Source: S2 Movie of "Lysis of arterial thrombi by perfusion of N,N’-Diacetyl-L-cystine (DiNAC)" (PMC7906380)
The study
The authors perfuse pig whole blood through a narrowed (stenotic) glass tube under arterial-like high shear, so that white clots rich in platelets and von Willebrand Factor can form, then perfuse known or candidate agents and compare them with a saline control.

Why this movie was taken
It is the example for N,N'-diacetyl-L-cystine (DiNAC), the disulfide dimer of N-acetylcysteine; the concentration shown is not stated. One panel, seen from above through a dissecting microscope, with no fluorescent marker or labels: the red colour is the blood itself. The tube has an inner diameter of 1.5 mm, reduced by 60-80% at the stenosis, which is coated with fibrillar collagen. Lightly heparinised blood is pumped at an initial wall shear rate of 3,500 per second until upstream pressure has risen by 30 mmHg; the agent, dissolved in PBS, then follows at 1 ml/min for up to an hour. Images were captured at 5 per second; playback speed is not stated, and there is no clock or scale bar.

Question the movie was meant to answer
What happens in and around the stenosis during blood perfusion, and does anything there change, when and where, during DiNAC perfusion?

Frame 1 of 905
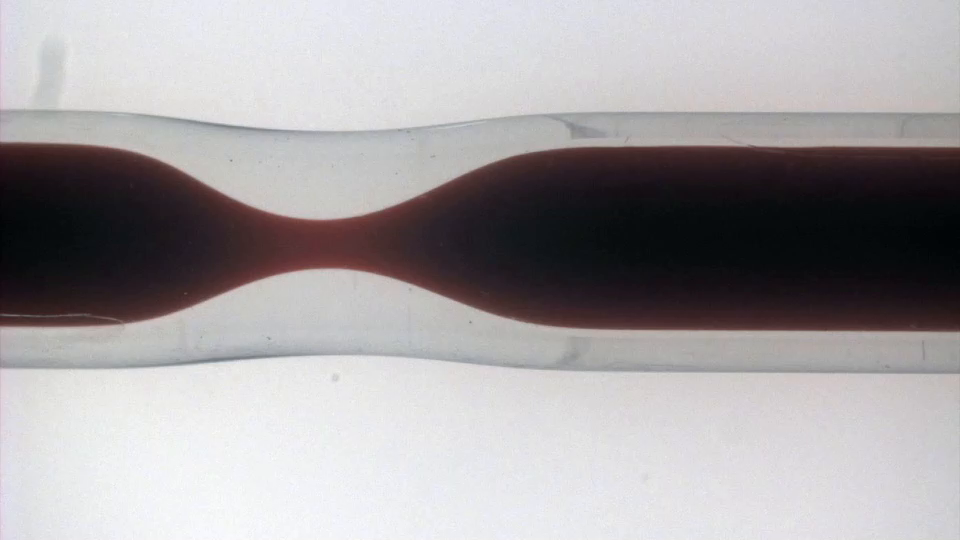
Whole pig blood fills the tube and is being driven through a collagen-coated narrowing that imitates a stenosed artery. The throat is roughly a quarter to a third of the full lumen width, so blood accelerates there and wall shear climbs steeply. From other work, plasma von Willebrand Factor (VWF) binds collagen and is stretched open by such shear, exposing sites that catch platelets through GPIb. Captured platelets activate, bind one another through integrin αIIbβ3 and recruit more VWF, building a platelet-rich clot. Light heparin should restrain thrombin and fibrin, so VWF-platelet bonds probably carry most of the load.

The experiment asks whether DiNAC can undo such a clot. VWF multimers are held together by disulfide bonds, which N-acetylcysteine can reduce through its free thiol. DiNAC is already oxidised and has no free thiol, so any effect would need thiol-disulfide exchange or another route; removal by flow alone also has to be considered.

No clot is visible yet. Haemoglobin provides the contrast, and red cells reach smoothly to the wall through the throat and beyond, with no pale platelet mass displacing them. The throat transmits more light mainly because its blood layer is thinner. A first layer of VWF and platelets would be too thin to see here, and one still frame cannot show flow.

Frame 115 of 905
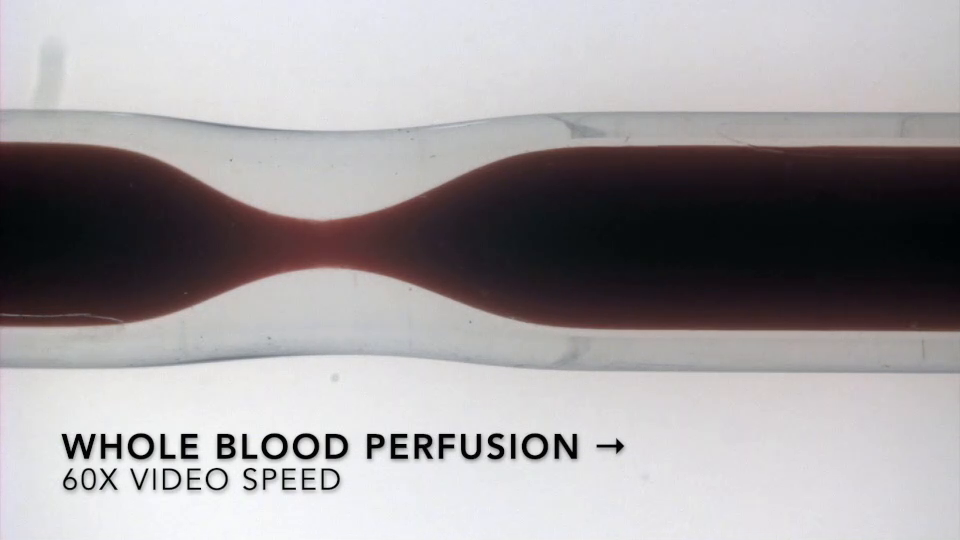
The blood is probably still in the lag phase of high-shear clotting, when VWF and the first platelets coat the surface before a bulk clot builds [PMC7596481]. The only hints of deposition are at the apex of the throat, where shear is highest. The edge of the red-cell column along one wall, smooth at first, has become slightly angular, and the column has narrowed from both sides by only a few micrometres, if the lumen is 1.5 mm. Because the two edges draw in toward each other, drift of the tube does not explain it, so a thin platelet-VWF layer may be starting to displace red cells on both walls, but the change is close to the resolution limit.

Red cells still fill nearly the full width of the throat, so any deposit remains far from occlusive. The caption's arrow places the shorter visible segment upstream, and its 60x speed means this interval probably covers about four minutes, if playback is near 30 frames per second. In other high-shear systems, a similar lag precedes rapid growth, as captured platelets activate and recruit more VWF and platelets.

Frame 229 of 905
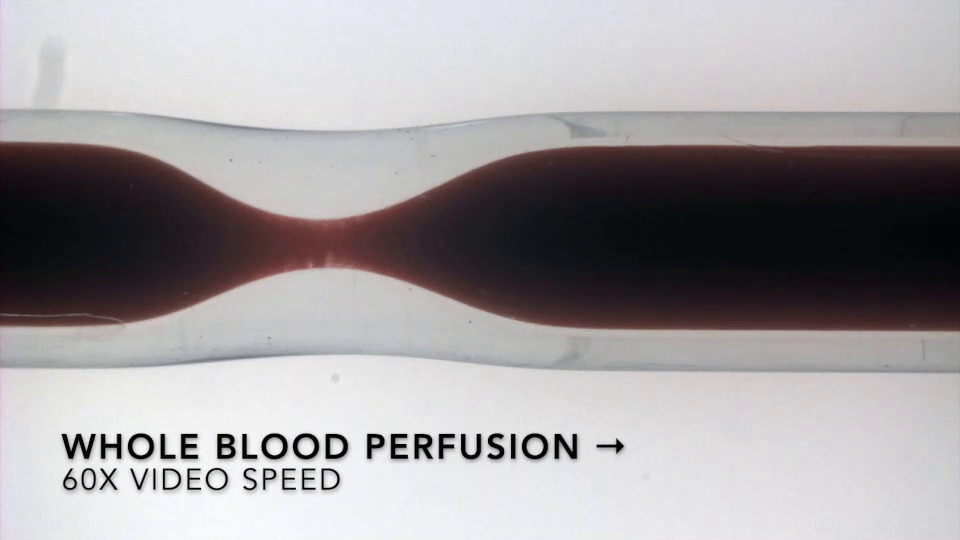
Platelet-rich clot is now building on the collagen at the throat, so the lag phase has given way to visible growth. Small pale tufts appear at one wall of the apex in the later part of the interval, then enlarge and multiply; the opposite wall also becomes mottled. Haemoglobin-poor material is locally displacing red cells, as expected if VWF tethers are capturing platelets that activate and hold further platelets.

Growth is patchy, probably because each early aggregate projects into faster flow and becomes a favoured site for more VWF and platelet capture. Its restriction to the throat, with no visible deposit in the wider segments, fits shear-dependent VWF binding, although collagen coating there could also set the location. The first clear tufts arise opposite the slight roughness noted earlier, so that roughness is weak evidence for the start of this clot.

Red cells still occupy most of the throat, so it is not occluded.

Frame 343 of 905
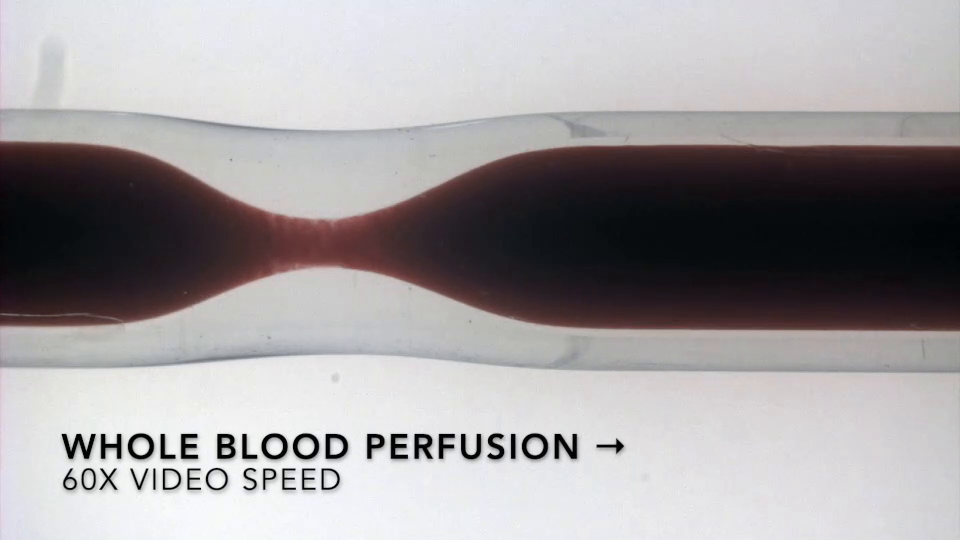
The platelet clot is now both growing and breaking off, so its size reflects a balance between capture and loss. The tufts noted earlier keep enlarging into a ragged pale cluster, then most of that cluster vanishes in two abrupt steps within about 8 seconds, if playback is near 30 frames per second, and red cells refill its place. Smaller tufts then grow on the same wall just past the apex, and these too vanish within about 4 seconds at the very end, while fresh pale deposit upstream of the apex on that wall remains.

Such sudden, piece-by-piece loss suggests embolisation: as a tuft projects into the stream, drag probably exceeds the strength of its VWF-platelet or collagen bonds. Gradual erosion would not remove whole tufts so fast. No fragment is seen leaving, as expected in fast, opaque blood. Meanwhile the opposite wall gains pale, mottled deposit that extends toward the upstream shoulder, so collagen-bound VWF and platelets are still accumulating there.

The throat remains open. Because these losses occur in blood, before DiNAC, detachment alone will not prove a drug effect.

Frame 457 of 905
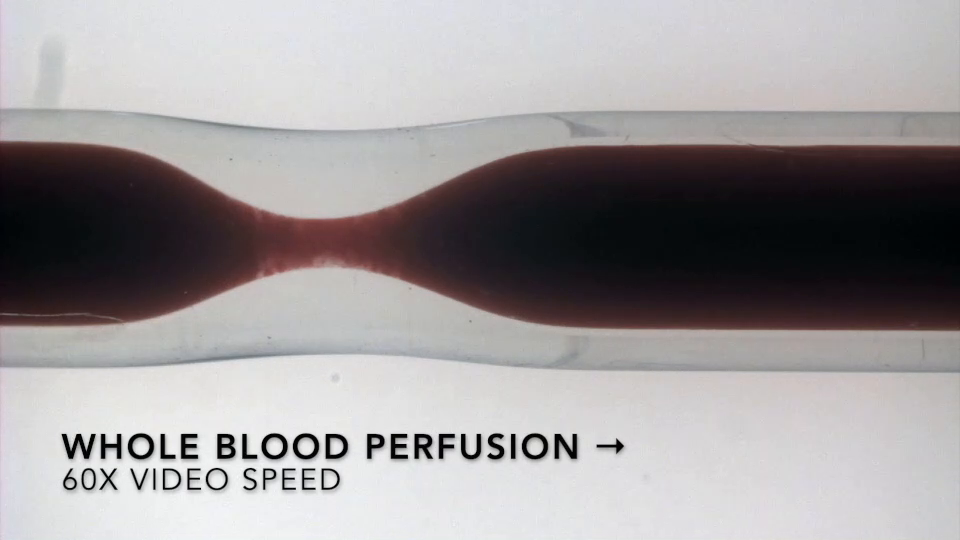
The platelet clot keeps turning over, now on both walls. The mottled deposit on the second wall thickens into a dense pale fringe that reaches roughly a third of the way across the throat. A little past the middle of the interval the whole fringe at the apex vanishes at once, within about 4 seconds (assuming playback near 30 frames per second), and red cells again reach a smooth edge there. Loss of the entire deposit in one step points to embolisation under drag, with failure at or near the wall rather than gradual erosion, though no fragment is seen leaving.

The wall that shed earlier also loses material before this, first the upstream part of its new deposit and then part of the apex deposit, each in a single step. Platelets keep accumulating there nonetheless, and pale tufts stand at its apex and upstream shoulder at the end. Regrowth on the same surface suggests that it stays adhesive, probably because collagen, VWF and some adherent platelets remain after the bulk breaks away. Faint new mottling is also starting at the upstream shoulder of the freshly cleared wall.

Capture and loss thus remain near balance. The throat is still mostly filled by red cells, and the perfusate is still blood, so DiNAC plays no part yet.

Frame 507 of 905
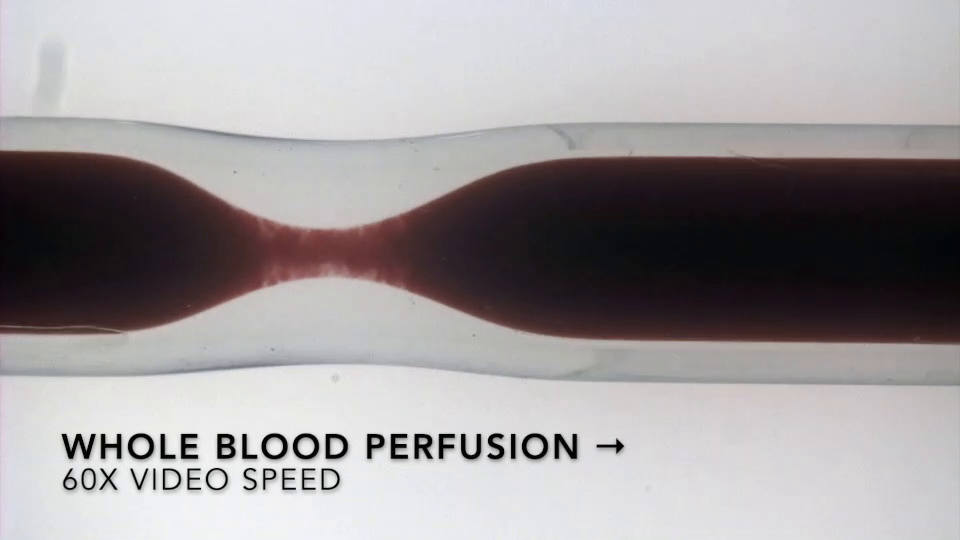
Platelet-rich clot is now accumulating faster than it is lost, and it lines both walls of the throat. The surviving tufts spread into a ragged pale fringe along one wall, from the upstream shoulder past the apex. The wall that had just shed gains mottling at its upstream shoulder and, by the end, on the downstream side. No large detachment like the earlier ones is visible.

This regrowth supports the idea that both surfaces stay adhesive after shedding, probably because residual VWF and platelets offer ready binding sites. Spread downstream may reflect platelets activated at the apex sticking just beyond it, though collagen there could also capture them.

The fringe builds steadily and is already clear before the tube shifts abruptly at the very end, so it is real growth rather than an effect of that movement. Red cells still form a continuous core: the clot narrows the throat without occluding it, still under blood perfusion.

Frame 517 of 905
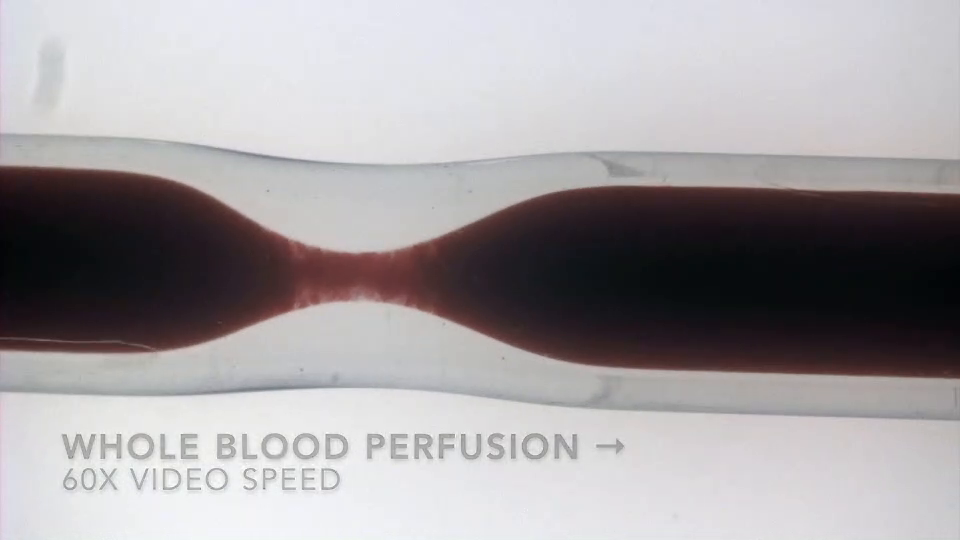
The platelet-rich clot does not visibly change over this short interval, about 20 seconds if playback is near 30 frames per second. The same pale tufts line both walls of the throat, densest at the upstream shoulder and apex, around a continuous core of red cells. They keep their pattern while the tube itself is repeatedly displaced, so the deposit is firmly enough attached to survive that disturbance.

The displacement and the fading blood caption suggest that the operator is handling the tubing to switch from blood to DiNAC, which would mean the 30 mmHg pressure rise has been reached. A modest visible clot could produce that rise, because resistance climbs steeply as a throat narrows. Blood still fills the tube without visible dilution, so no agent has evidently arrived; whether flow continues cannot be seen. This is effectively the pre-treatment baseline.

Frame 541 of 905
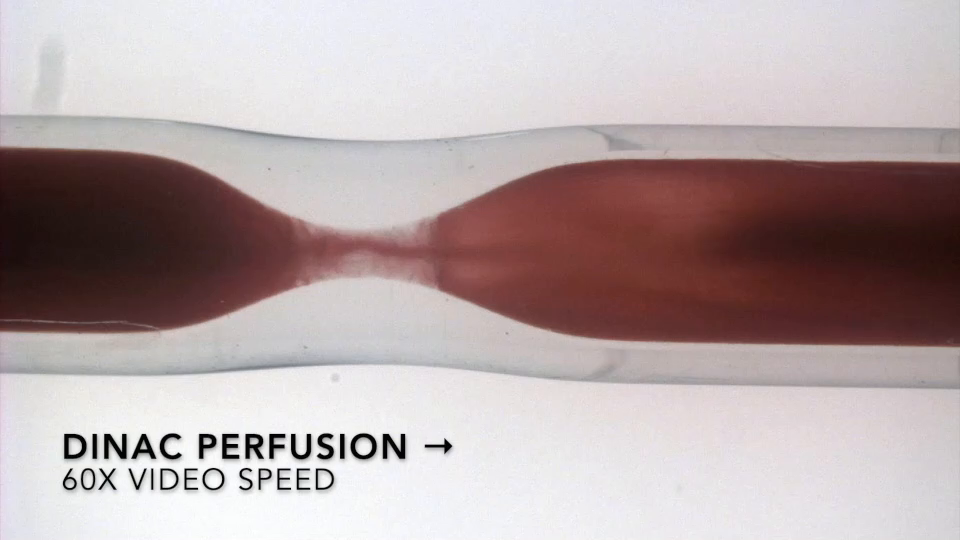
DiNAC solution is now reaching the stenosis and diluting the blood, so the clot is being unmasked rather than visibly dissolved. The clot and blood look unchanged until the last third of the interval. Haemoglobin absorption then falls within about 15 seconds (assuming playback near 30 frames per second), and pale platelet-rich masses stand out along both walls, with a thin red stream between them. Clot growth could look similar, but the simultaneous clearing of the wider segments favours dilution.

The earlier notes therefore probably underestimated the clot, because red cells above and below it hid its bulk; a narrow channel like this better explains the pressure rise.

That channel is still open: streaks fan from the throat into the downstream expansion, which clears faster than the upstream segment, probably as the emerging jet mixes and displaces retained blood. The clot has survived the switch without visible detachment, but it is too early to judge any chemical effect of DiNAC.

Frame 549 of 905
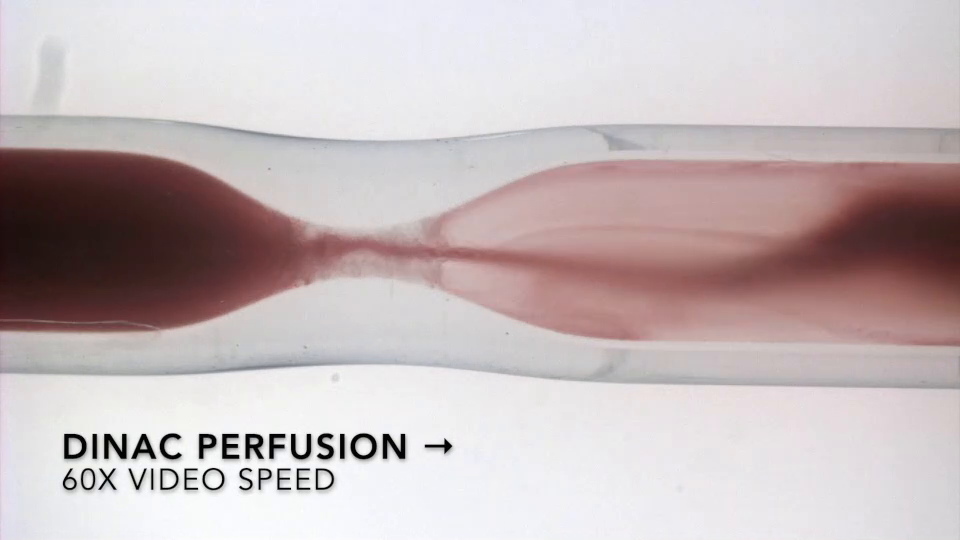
The clot keeps its bulk and its open channel while perfusate washes blood out of the segment beyond it. Over about 16 seconds (assuming playback near 30 frames per second), the downstream expansion loses most of its red cells, but a narrow red stream still runs from the gap between the pale platelet masses into denser blood farther on. That continuous stream shows the channel is patent.

The upstream segment began to lighten at the same moment as the downstream one but has since changed little and stays dark. Probably the lighter DiNAC solution slides over denser blood lying on the tube floor, which still absorbs light when viewed from above, while the stream draws some of that blood through the throat.

The platelet masses keep their outlines on both walls and now look paler as red cells around them thin out. With no visible detachment, this is washout rather than thrombolysis, and exposure to DiNAC is still too brief to judge.

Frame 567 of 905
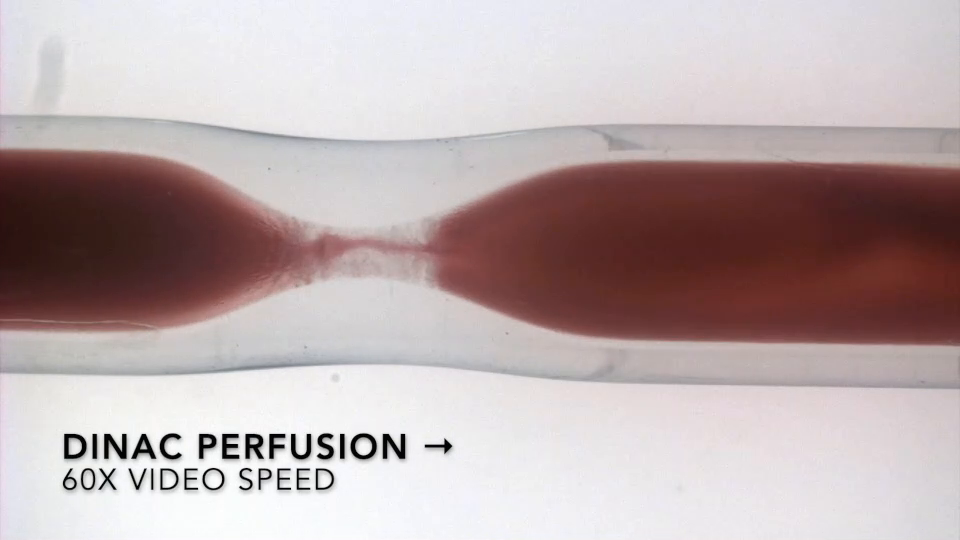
The clot stays in place and its channel stays narrow, while the segment beyond it first clears further and then refills with blood. The refill is fast, mostly within about 12 seconds if playback is near 30 frames per second. Red-cell bands thicken along the wall and curl around a shrinking clear pocket, which suggests a recirculating eddy beside the off-centre jet leaving the throat. Retained upstream blood pushed through the channel probably feeds it, but heavier blood creeping back from farther downstream could contribute.

The clearing was therefore temporary, and blood and DiNAC solution are still mixing unevenly, so the clot's exposure to DiNAC is uncertain.

Pale platelet-rich masses still line both walls around the thin red stream, and while the pocket is clear it holds no visible fragment. The returning red cells therefore reflect flow and mixing rather than clot dissolution.

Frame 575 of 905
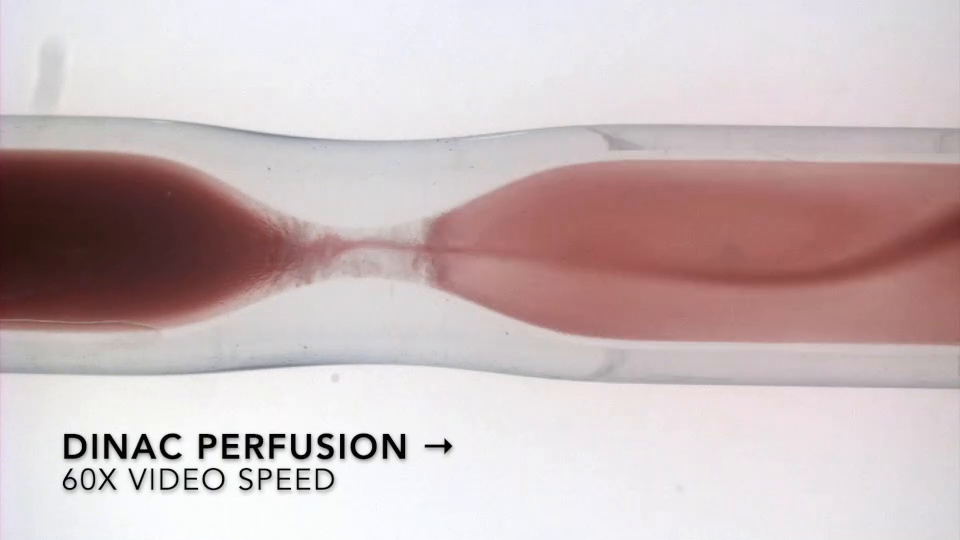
The bulk of the platelet clot holds in place, but a small fragment has probably been released. As the downstream segment pales at the end of the interval, a small grey body comes into view in the eddy beside the red stream. It was not there when this pocket was clear shortly before, so it entered during the refill, probably as a platelet-VWF piece shed from the throat, though delivery from upstream is possible. It appears about a minute after dilution began, too early to separate DiNAC from flow disturbance at the switch.

The segment stays dark for the first half of the interval, then loses much of its red-cell absorption within a few seconds and keeps paling (assuming playback near 30 frames per second). At 1 ml/min, that short stretch of lumen would be exchanged in about a second, so a burst or resumption of DiNAC flow through the patent channel is a plausible cause.

Red cells still leave the channel as a coherent thread that bends toward one wall, suggesting laminar flow with little mixing. The dark upstream segment, probably blood layered beneath the lighter solution, could feed it. The thread is thinner and paler within the throat, but the pale masses keep their outlines, so this more likely reflects fewer red cells than clot growth.

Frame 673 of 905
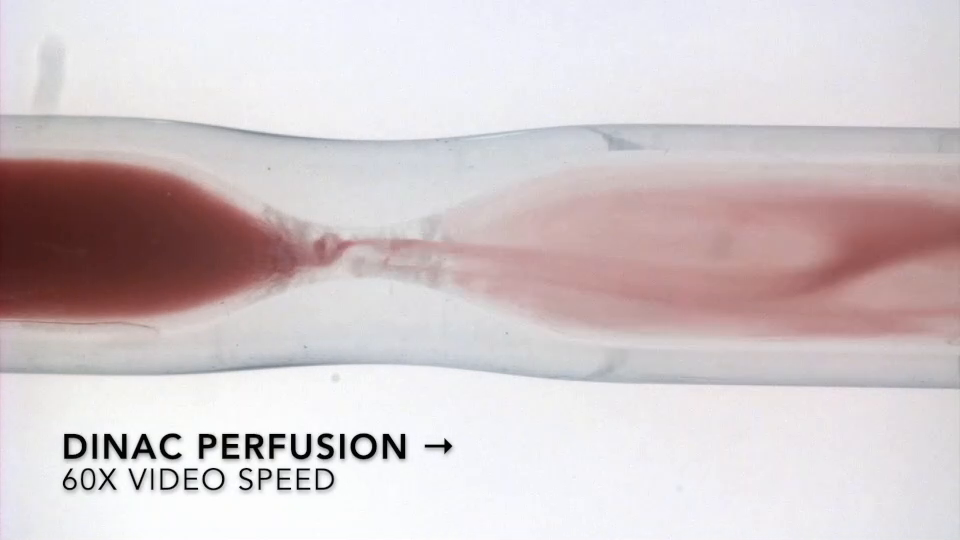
The clot has begun to lose its structure in the throat itself. For most of the interval it holds: pale platelet masses line both walls, while clear perfusate fills the downstream segment around one thin thread of red cells. That steady, unmixed thread suggests laminar flow through a stable channel, drawing on the retained upstream blood, which pales as it is depleted or diluted. The small grey body seen earlier keeps circulating in the eddy beside the thread, often smeared by its own motion, so it is free in the fluid and probably a trapped clot fragment.

Late on, red cells gather in a small knot at the throat's upstream end. Within the last 30 seconds or so (assuming playback near 30 frames per second), several red streams spread downstream, then the thread kinks and takes a new path around the larger pale mass, which becomes patchy as red cells enter a cleft in it. Part of the clot has probably shifted or torn, opening new paths for blood; no new fragment is seen leaving.

This comes about four minutes after dilution began, so weakening of VWF by DiNAC is possible. Drag alone is too, since similar clots broke off in blood. Substantial deposit remains.

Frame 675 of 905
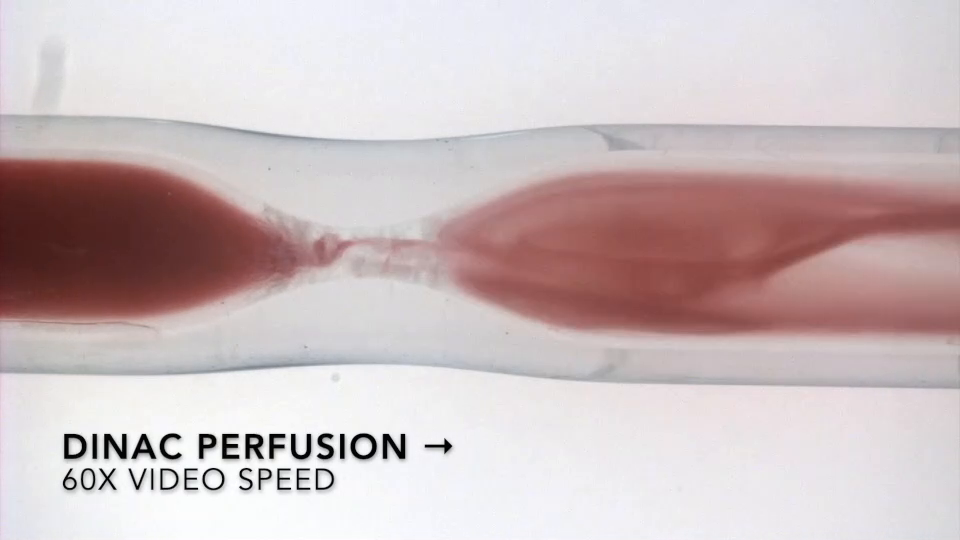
The segment beyond the clot is suddenly refilling with red cells, while the clot itself barely changes. In about 4 seconds (assuming playback near 30 frames per second), haemoglobin absorption rises sharply from the throat's exit along most of the expansion, leaving a clear pocket farther downstream. Because the part nearest the throat darkens while that pocket persists, the likelier source is retained upstream blood pushed through the clot. At 1 ml/min, 4 seconds is ample time to exchange this short stretch. Denser blood creeping back from downstream, should flow have faltered, is not excluded.

Pale platelet masses still line the throat, and the red-cell knot, its kinked stream and the cleft in the larger mass stay in place, so no further piece is visibly lost from the throat. The circulating body is now hidden by the returning blood. The refill may follow the recent clot shift, but similar refilling occurred earlier with the clot in place, so the refill alone is not evidence of breakup or of a DiNAC effect; the new stream path and the cleft are better evidence.

